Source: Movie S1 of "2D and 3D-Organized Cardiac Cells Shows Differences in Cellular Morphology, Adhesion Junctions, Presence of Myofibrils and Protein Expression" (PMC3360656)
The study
The authors take hearts from 11-day-old chick embryos, partly dissociate them with trypsin and pipetting, and plate the mixture on collagen-coated plastic coverslips. Each dish then holds two groups of cells side by side: 3D-aggregates, which are small fragments of heart tissue, and isolated 2D-cells on the substrate. The authors compare the two groups grown in the same medium.

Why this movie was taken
It is part of the functional description of the live cultures, which were grown for 48 h before recording. It shows one 3D-aggregate by phase contrast videomicroscopy. There is no stain or fluorescent marker, so grey levels come only from phase contrast optics; no drug or stimulus is described. Single panel, real time, about 0.03 s between frames, with a printed clock running from 0.00 to 7.08 s. Scale bar 100 µm.

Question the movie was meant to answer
What, if anything, does an unstimulated aggregate do over a few seconds in culture, and if anything changes, where, when and for how long?

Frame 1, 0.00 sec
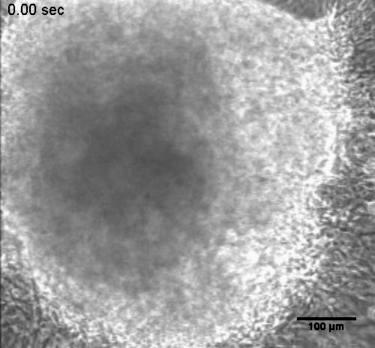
The aggregate is a fragment of embryonic ventricular or atrial wall that escaped full dissociation, so its cardiomyocytes probably still sit in three dimensions among fibroblasts, endothelial cells and matrix. It is more than 500 µm across. Its middle transmits little light because many cell layers are stacked there, while the rim is thinner and resolves into granular, closely packed cells. Around it, flattened, elongated cells cover the collagen, some of them fanning away from the margin. They are probably outgrowing fibroblast-like cells mixed with settled 2D-cells, but phase contrast cannot identify the types.

In embryonic chick heart generally, some myocytes depolarise spontaneously. Gap junctions pass the action potential to neighbours, calcium enters and is released from stores, and sarcomeres shorten together, then relax as calcium is cleared. With no stimulus here, any beat would have to arise from the culture's own pacemaking. The recording tests whether that machinery still works after 48 h, and whether the fragment acts as one unit or as separate patches.

For now the aggregate looks cohesive and attached, with its margin continuous with the surrounding cell layer. One frame cannot say whether it is resting or contracted, so this is only the reference for later displacement.

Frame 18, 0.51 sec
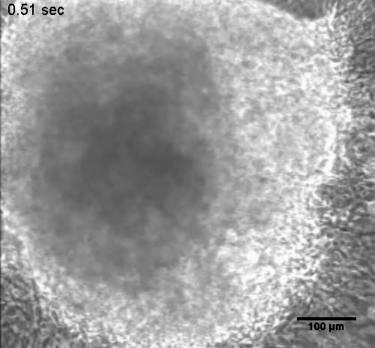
The aggregate stays mechanically quiet for this half second. Cells along its thin rim, the bright margin and the flattened cells just outside all keep their positions, with no shortening, recoil or tugging on the surrounding layer. Faint changes of shade in the thick core shift no structure and are no more than image noise, though the core's low contrast could hide very small movements.

In embryonic chick myocardium generally, a twitch and its relaxation take a few tenths of a second, so a fragment caught in mid-beat at the start should have visibly relaxed by now. The first frame therefore probably shows resting length, and the myocytes are probably in diastole, with low cytosolic calcium and few cross-bridges engaged. Pacemaker cells could be drifting toward threshold, but phase contrast does not report voltage or calcium. So far, a pause between beats and a non-beating fragment look the same.

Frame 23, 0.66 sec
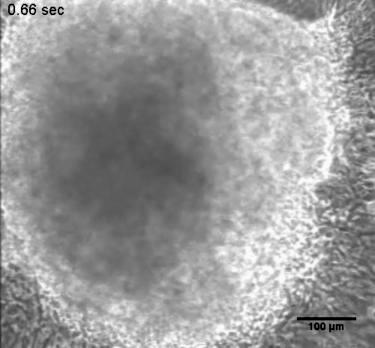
The aggregate has begun to contract without a stimulus, so the earlier quiet was probably diastole in a living, excitable fragment. Movement is slight by 0.54 s and clear by 0.57 s. The margin beside the notch draws in by about 5 µm and the visible margins on other sides by roughly 2–4 µm, all toward the middle. The peak comes at 0.60–0.63 s. By 0.66 s the notch-side margin has already given back about a third, so relaxation is under way. Flattened cells just outside are pulled inward too, by about 1–2 µm. Opposite margins move in opposite directions, which rules out stage drift.

Core and rim change together within about a frame, suggesting one coupled unit. Gap-junctional spread across a fragment this small could take only milliseconds, too fast to locate the pacemaker here. Underneath, an action potential has probably raised calcium and engaged cross-bridges. Myocytes that shorten must also thicken; the core darkens and its shading spreads, as thicker tissue would make it do. One contraction cannot yet establish a rhythm.

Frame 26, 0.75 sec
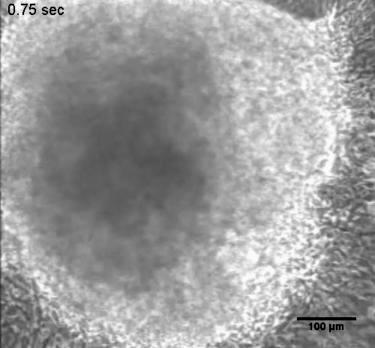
The aggregate relaxes, completing what looks like a single twitch. The notch-side margin slides back outward by about 3–4 µm over these frames. Its remaining displacement roughly halves with each frame, so little is left at 0.75 s. The margin on the opposite side recovers slightly later. The core lightens again and its shading shrinks back, so myocytes across the fragment are probably lengthening and thinning almost together. The flattened cells outside, which had been pulled in by 1–2 µm, spring back at the same time.

From first motion near 0.54 s, the mechanical event lasts roughly 0.2 s, which fits a brief twitch rather than a sustained contracture. Underneath, the membrane has probably repolarised. In embryonic heart generally, the sarcoplasmic reticulum pump and sodium–calcium exchange then lower cytosolic calcium, so cross-bridges detach. Titin, matrix and strained attachments at the margin probably supply the recoil.

The tissue seems close to its resting shape, though a small, slow residual recovery could go unseen. Only another beat would show rhythm.

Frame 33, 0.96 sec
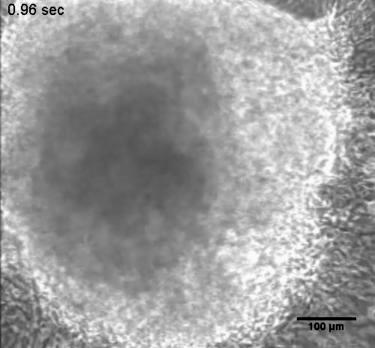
The aggregate rests after its twitch, with no second contraction for about 0.2 s. Granular cells in the thin rim and the bright margin hold the positions they had reached by 0.75 s, which supports the reading that relaxation was essentially complete by then. The core changes only faintly in shade, without coherent displacement, and the flattened cells outside stay still.

The myocytes are therefore probably back in diastole, with cytosolic calcium low and few cross-bridges attached. No patch of the visible rim twitches on its own, so nothing here contradicts a single coupled unit. An after-contraction, which calcium-overloaded heart cells can show, is also not visible, though one buried in the core could be missed.

Membrane excitability has probably recovered, at least in part, and pacemaker cells may be depolarising again, but neither can be seen here. If the fragment beats repeatedly, this interval from onset already exceeds 0.4 s.

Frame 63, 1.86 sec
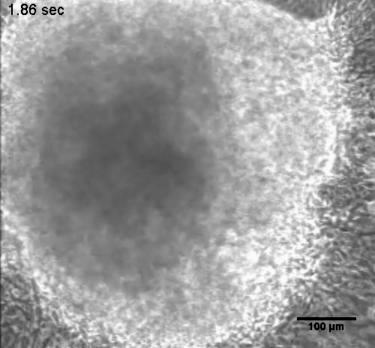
The aggregate stays at rest for another 0.9 s. The bright margin and the granular cells of the thin rim keep the positions they reached after the twitch, the core shows no coherent displacement, and the flattened cells outside are still. A second twitch as long as the first, about 0.2 s, should have been noticed, though a weaker or deeply buried one could be missed.

More than 1.3 s have now passed since contraction began near 0.54 s, so any regular rhythm would be slower than about 45 beats per minute. The chick heart at this age beats several times faster in the egg. The fragment has probably lost the drive of the sinoatrial pacemaker. In chick ventricle generally, automaticity declines as the embryo matures and stronger potassium currents stabilise the resting membrane. Cooling during recording could also slow the beat.

The pause far exceeds mechanical relaxation, so slow or failed pacemaker depolarisation probably limits the next beat, not lingering refractoriness. The first twitch could still be an isolated event.

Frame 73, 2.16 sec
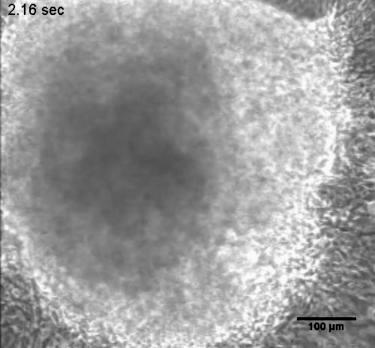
The aggregate stays relaxed through 2.13 s, with the rim and margin at rest and the flattened cells outside still. The myocytes are therefore probably in diastole until then, with few cross-bridges engaged. At 2.16 s the granular texture of the rim softens and darkens and the notch-side margin has edged inward by about 0.4 µm. The change is larger than the flicker between resting frames and is confined to the aggregate's rim. It is most likely the first shortening of a second twitch, since the first also began with a slight change in the rim. Sustained, coherent displacement would settle it.

About 1.62 s have passed since the first onset. If a beat is starting now, the interval corresponds to about 37 per minute, consistent with slow intrinsic pacemaking. The action potential would then already have fired, since in heart cells generally it precedes shortening by milliseconds to tens of milliseconds. Membrane voltage and calcium remain unseen here, so that step is inferred.

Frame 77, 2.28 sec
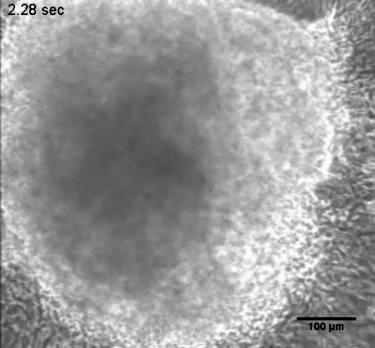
The aggregate contracts a second time without a stimulus, so the change at 2.16 s was the start of a beat. Most shortening occurs between 2.16 and 2.22 s. The notch-side margin draws in by about 5 µm in all, peaks at 2.22–2.25 s and has eased outward slightly at 2.28 s. Margins on other sides also move toward the middle, by roughly 2–4 µm. In the notch, the retreating edge exposes more of the flattened cells, which are themselves pulled inward by about 1–2 µm.

The core darkens and its densest shading grows in area by about a seventh, spreading on several sides while the margins close in. Myocytes are probably shortening and thickening as calcium engages cross-bridges, so light crosses more tissue. Core and rim again change together, supporting electrical coupling, though passive pulling by neighbours could contribute.

Onset follows the first by about 1.62 s, equivalent to 37 beats per minute. Two similar twitches weaken the isolated-event reading and suggest slow intrinsic pacemaking, but one interval cannot establish regularity.

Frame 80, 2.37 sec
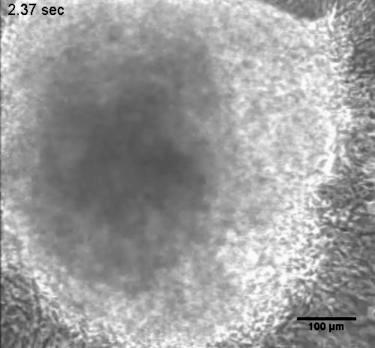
The aggregate relaxes, ending a second twitch that closely resembles the first. By 2.31 s the notch-side margin has recovered about half of its roughly 5 µm excursion, and a small fold just inside it is reopening. About four-fifths of the return is done by 2.34 s, with little left at 2.37 s. The rim's granular texture sharpens again as the tissue probably flattens back into focus. The core lightens and its shading contracts toward its resting outline, as expected if the middle is thinning. The flattened cells outside slide back by the 1–2 µm they had been pulled.

From about 2.16 s, the twitch lasts roughly 0.2 s, and relaxation takes a similar time to the first. Calcium removal and elastic recoil therefore probably work equally well on both beats, with no sign of contracture or lingering tension. Core and rim recover almost together, as expected if one action potential drives the whole fragment, though recoil in one region could also pull another. A third beat near 3.8 s would support a regular rhythm.

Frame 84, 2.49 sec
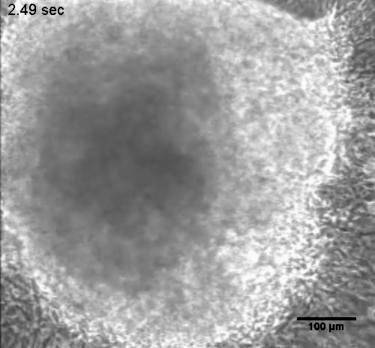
The aggregate settles back into rest after its second twitch. Granular cells in the rim and at the border of the thick core keep their places over 0.12 s, and the margin eases outward by less than half a micrometre. Shade changes in the core carry no coherent displacement, and the flattened cells outside stay still. Mechanical relaxation was therefore essentially complete by about 2.37 s, as it was by 0.75 s after the first beat.

The myocytes are probably back in diastole, with calcium low enough that few cross-bridges remain attached. The slight residual creep could be viscoelastic recoil of matrix and cell attachments rather than lingering active tension, but these frames cannot separate the two. No after-contraction or independently twitching patch is visible so far, although this window is short and one deep in the core could be missed.

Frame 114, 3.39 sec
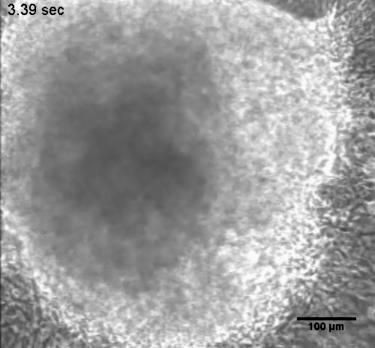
The aggregate stays at rest for another 0.9 s. The bright margin, the small fold just inside it and the granular cells of the rim all keep the places they had at 2.49 s, and the flattened cells outside are still. Because the margin creeps no further outward, relaxation was essentially finished by then, and the myocytes probably hold little residual tension.

No extra beat or separately twitching patch interrupts this pause, just as none interrupted the first, although a weak or deeply buried twitch could be missed. The fragment has now gone about 1.2 s since its second onset, still short of the 1.6 s between the first two, so the silence fits slow pacing and does not yet suggest a missed beat. The myocytes have probably long since repolarised, and a few automatic cells may be drifting toward threshold, but phase contrast cannot show that. A contraction near 3.8 s remains the test of regularity.

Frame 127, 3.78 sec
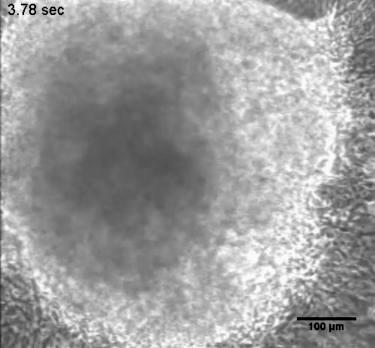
The aggregate stays in diastole through 3.75 s. The bright margin, the fold just inside it and the granular rim cells keep their resting places, and no patch twitches on its own. At 3.78 s the rim's texture alters and darkens very slightly, and the notch-side margin has edged inward by about 0.4 µm while the core and outside cells stay unchanged. The change is small, but it is confined to the rim and takes the form seen at 2.16 s, so it is probably the earliest shortening of a third beat.

The pause since the second onset now equals the 1.62 s between the first two, so the frames up to here rule out a visible beat well ahead of schedule but only begin to support a regular one. If pacing is steady, automatic cells should have reached threshold just before now, though their voltage is unseen. Coherent inward movement within the next 0.1 s would support a steady pacemaker; continued stillness would mean that the interval varies or that firing or conduction has failed.

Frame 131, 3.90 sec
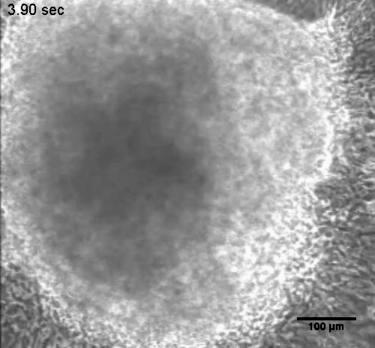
The aggregate contracts a third time on schedule, so the faint change at 3.78 s was the start of a beat. Shortening is obvious by 3.81 s. The notch-side margin draws in by about 5 µm in all, reaches its furthest point by 3.84–3.87 s and has begun easing outward at 3.90 s. Other margins close in by roughly 2–4 µm. The notch again widens, the core darkens and its shading spreads as the tissue probably thickens, and nearby flattened cells are drawn in by 1–2 µm.

Onsets near 0.54, 2.16 and 3.78 s give two intervals of about 1.62 s, equal within a frame, or 37 beats per minute. This rules out an isolated event and supports one dominant, steady pacemaker within the culture, though its cells cannot be located. Similar amplitude and direction on each beat suggest that it probably recruits much the same myocytes each time, with sarcoplasmic calcium stores probably refilled during the long diastole. A fourth onset would be expected near 5.4 s.

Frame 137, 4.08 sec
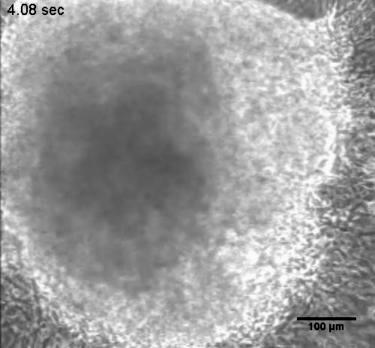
The aggregate relaxes and completes its third twitch. Most of the return comes between 3.90 and 3.96 s: the notch-side margin moves outward by about 3 µm of its roughly 5 µm excursion, the small fold inside it reopens, and the rim's granular texture sharpens. Little change follows 3.99 s, and the tissue then rests through 4.08 s. The core lightens and its shading shrinks back, while the flattened cells outside slide back by the 1–2 µm they had been pulled.

Counted from 3.78 s, the twitch again lasts about 0.2 s, so all three beats have similar duration and recovery. The myocytes are probably releasing and clearing similar amounts of calcium each time, and the margin's attachments appear to withstand repeated pulling without visible slippage. Contraction occupies only about an eighth of the 1.6 s cycle, which fits the long pause being set by pacemaking rather than by slow relaxation. No after-contraction or independently twitching patch is visible.

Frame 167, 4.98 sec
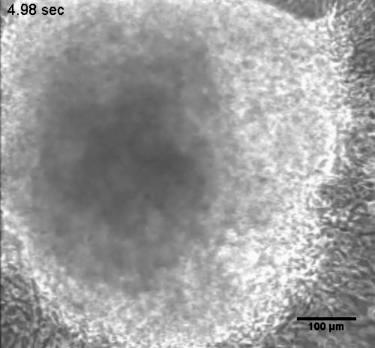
The aggregate stays in diastole for another 0.9 s. The bright margin, the small fold inside it and the granular rim cells hold the places they had reached after the third twitch. The core shows only faint shade changes without displacement, and the flattened cells outside are still. Three beats have therefore left no visible creep or slack at the margin, so the myocytes probably return to much the same low resting tension each time.

No extra beat or separately twitching patch appears, although a weak or buried one could be missed. If the fragment contains several automatic cells, the dominant pacemaker probably resets the others through gap junctions at every beat, which would keep this pause clean; a fragment with only one active site would look the same. About 1.2 s have passed since the third onset, so silence is expected until about 5.4 s.

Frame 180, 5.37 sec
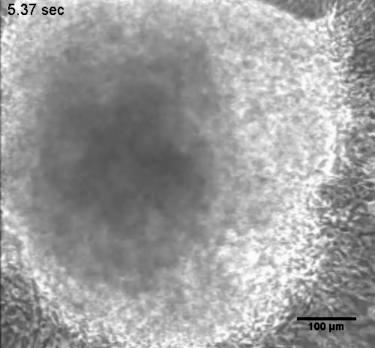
The aggregate stays in diastole for another 0.4 s, right up to the moment the next beat is due. The bright margin, the fold just inside it and the granular cells along the border of the thick core keep their resting places. Faint shade changes in the core at 5.37 s are no larger than ordinary flicker, so they do not mark an onset.

With intervals of about 1.62 s, the fourth contraction should begin near 5.40 s, so this silence fits a steady pacemaker and is not a missed beat. It also shows that no early beat has broken in, at least none large enough to see.

In spontaneously active heart cells generally, diastolic depolarisation ends in an action potential a few milliseconds to tens of milliseconds before shortening. The pacemaker cells are therefore probably close to threshold, or just past it, while the tissue still looks relaxed. Phase contrast shows only the mechanical result.

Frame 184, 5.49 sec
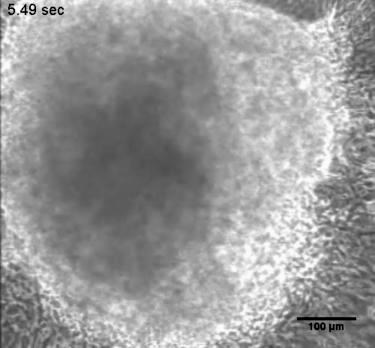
The aggregate contracts a fourth time, right when a steady pacemaker would predict. The rim's granular texture changes and the notch begins to widen at 5.40 s. By 5.43 s the notch-side margin has drawn in and the fold just inside it has narrowed. Displacement reaches about 5 µm there by 5.46 s and is largely held at 5.49 s, so shortening takes well under 0.1 s. The core darkens and its shading spreads as the tissue probably thickens.

Three intervals of 1.60–1.63 s now agree within a frame. The action potential probably starts from the same dominant site, or from a few mutually entrained automatic cells, each time. On all four beats the notch-side margin reaches half of its shortening several milliseconds before the opposite margin, up to about 10 ms. This hints at activation spreading across the fragment by the same route, although regional differences in stiffness could also do it.

The flattened cells outside show no clear shortening of their own. They are drawn about 1–2 µm inward in step with the margin, probably passively. They may be non-muscle cells or uncoupled myocytes. Relaxation should finish near 5.6 s.

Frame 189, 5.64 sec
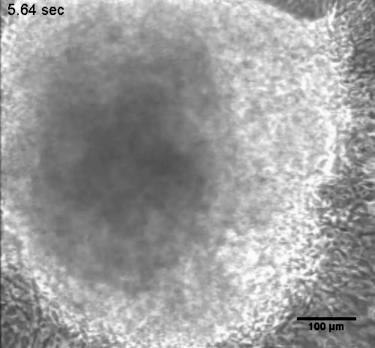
The aggregate relaxes and completes its fourth twitch. The notch-side margin is clearly moving outward by 5.52 s, when the small fold just inside it begins to reopen. Most of the return, about 5 µm in all, is over by 5.58 s. The notch narrows as the rim spreads back over it, the core lightens as its shading shrinks, and little moves from 5.61 to 5.64 s. The opposite margin again recovers about 10 ms after the notch side, as it did on each earlier beat, so the side that shortens first also relaxes first.

Counted from 5.40 s, the twitch again lasts about 0.2 s, so four beats now share similar duration and recovery. Calcium removal and cross-bridge detachment probably keep pace with each release, with no visible fatigue or build-up of resting tension over this short series. Elastic matrix and cell attachments probably store strain during shortening and give it back.

The myocytes are probably entering diastole again. At the same interval, a fifth onset would fall near 7.02 s, just before the recording ends.

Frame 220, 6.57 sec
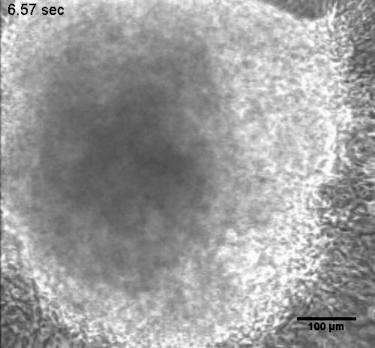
The aggregate stays in diastole for another 0.9 s after its fourth twitch. The bright margin, the fold inside it and the granular cells bordering the thick core hold the positions they had at 5.64 s, so relaxation was essentially complete by then. The core's slightly grainier texture at 6.57 s moves no structure and is only image noise.

No extra or local twitch is visible, as in the earlier pauses, although a weak or deeply buried one could be missed. The myocytes are therefore probably holding their calcium in the stores between beats, without spontaneous release large enough to shorten the tissue.

About 1.2 s have passed since the fourth onset, so silence is what a steady 1.62 s cycle predicts. It does not yet confirm a fifth beat, which should begin near 7.02 s and would be caught only at its start before the recording ends.

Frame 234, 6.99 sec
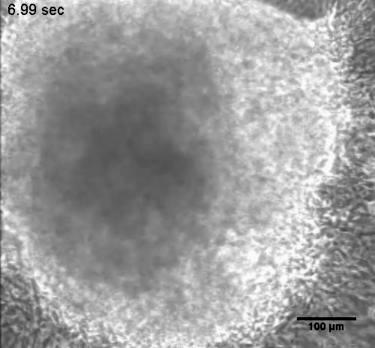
The aggregate stays in diastole for almost another 0.4 s, through 6.96 s. The bright margin, the fold just inside it and the granular cells of the thin rim keep their resting places, and the flattened cells outside are still. At 6.99 s the rim's fine texture softens and darkens slightly, as it did at 2.16 and 3.78 s, and the notch-side margin has edged inward by about 0.4 µm. The change exceeds ordinary flicker and is confined to the aggregate's rim, so it is probably the first shortening of the fifth beat.

No early or local twitch is visible in this last full pause. With intervals of 1.60–1.63 s so far, an onset here falls within about a frame of schedule and is consistent with an unchanged pacemaker. Its cells have probably just fired, since in heart cells generally shortening lags the action potential by milliseconds to tens of milliseconds. With under 0.1 s left, the recording could show this beat's shortening but not its relaxation.

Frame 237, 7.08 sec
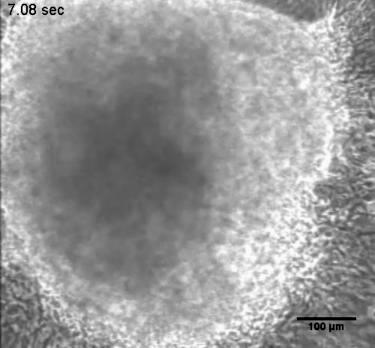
The aggregate carries through its fifth twitch, on time. Building on the faint change at 6.99 s, shortening is clear by 7.02 s: the notch-side margin has drawn in and the notch has widened over the flattened cells. It advances further by 7.05 s, then holds at 7.08 s, about 5 µm in all. The other visible margins also move inward, by roughly 2.5–4 µm, so myocytes across much of the fragment are probably shortening together, not just one edge being pulled. Relaxation falls outside the recording.

First motion near 0.54, 2.16, 3.78, 5.40 and 6.99 s gives four intervals of 1.60–1.63 s when timed at mid-shortening, or about 37 beats per minute. After 48 h in culture, the unstimulated fragment therefore beats as a regular unit, each complete twitch lasting about 0.2 s. A dominant pacemaker, gap-junctional coupling and intact calcium cycling probably underlie this, but the movie shows only mechanics; it cannot identify the pacemaker cells or prove that the rhythm originates inside the fragment.

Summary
The aggregate is a fragment of embryonic heart that beats spontaneously, shortening and relaxing as one cohesive unit. Contractions begin near 0.54, 2.16, 3.78, 5.40 and 6.99 s, 1.60–1.63 s apart when timed at mid-shortening (about 37 per minute). In each beat all visible margins close in toward the middle, by about 5 µm beside the notch and 2–4 µm elsewhere. The core darkens and its shading spreads, probably because the tissue thickens. The four complete twitches each last about 0.2 s; the fifth is still contracted when the recording ends.

Between beats the tissue rests for about 1.4 s and returns to the same shape, with no visible extra beats, contracture or slippage at the margin. Nearby flattened cells are drawn in by about 1–2 µm with each beat and spring back.

In embryonic heart generally, automatic cells trigger an action potential, gap junctions spread it, calcium engages cross-bridges, and calcium removal with elastic recoil restores length. That chain probably operates here, but phase contrast shows only its mechanical output.

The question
The movie answers the question clearly for this aggregate: without stimulation, it beats regularly. Rest at 0.00, 1.86, 3.39 and 5.37 s contrasts with contraction at 7.08 s, when the margin is drawn in on opposite sides. Complete beats run from about 0.54–0.75, 2.16–2.37, 3.78–3.99 and 5.40–5.61 s.

Movement involves the rim, margin and core, and reaches the surrounding cells weakly. Where the beat starts remains unproven. The notch-side margin leads the opposite one by several milliseconds on every complete beat and relaxes about 10 ms earlier, which suggests a repeated route of activation but could also reflect regional stiffness. The thick core may be pulled passively. One aggregate over 7 s also cannot show how common or lasting this rhythm is.

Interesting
1. The rhythm is slow but regular; chick embryos at day 11 and later run at about 206–231 beats per minute in the egg [PMC6891743], roughly six times faster. The fragment may lack sinoatrial cells, may be cool, or may be ventricular muscle, whose strong inward-rectifier current at day 11 [PMC2788539] would oppose pacemaking. I am confident of the rate, not of the cause. Control the temperature, map voltage optically, and test pacemaker-current block and adrenergic stimulation.

2. The neighbouring flattened cells move with the beat but much less than the margin, about 1–2 µm within some 50 µm of it. They are probably dragged, and may be non-muscle cells, uncoupled myocytes, or cells held by strong adhesion to collagen. I am sure of the movement, unsure of its cause. Image calcium in both groups, then stain for troponin and connexins.

3. The core darkens with each beat, yet whether its myocytes contract is unclear. In tissue this thick, oxygen supply could limit deep cells, leaving the outer layers to do most of the work. This is speculative. Deep calcium imaging, hypoxia probes and viability staining of sections could show whether the core is active.

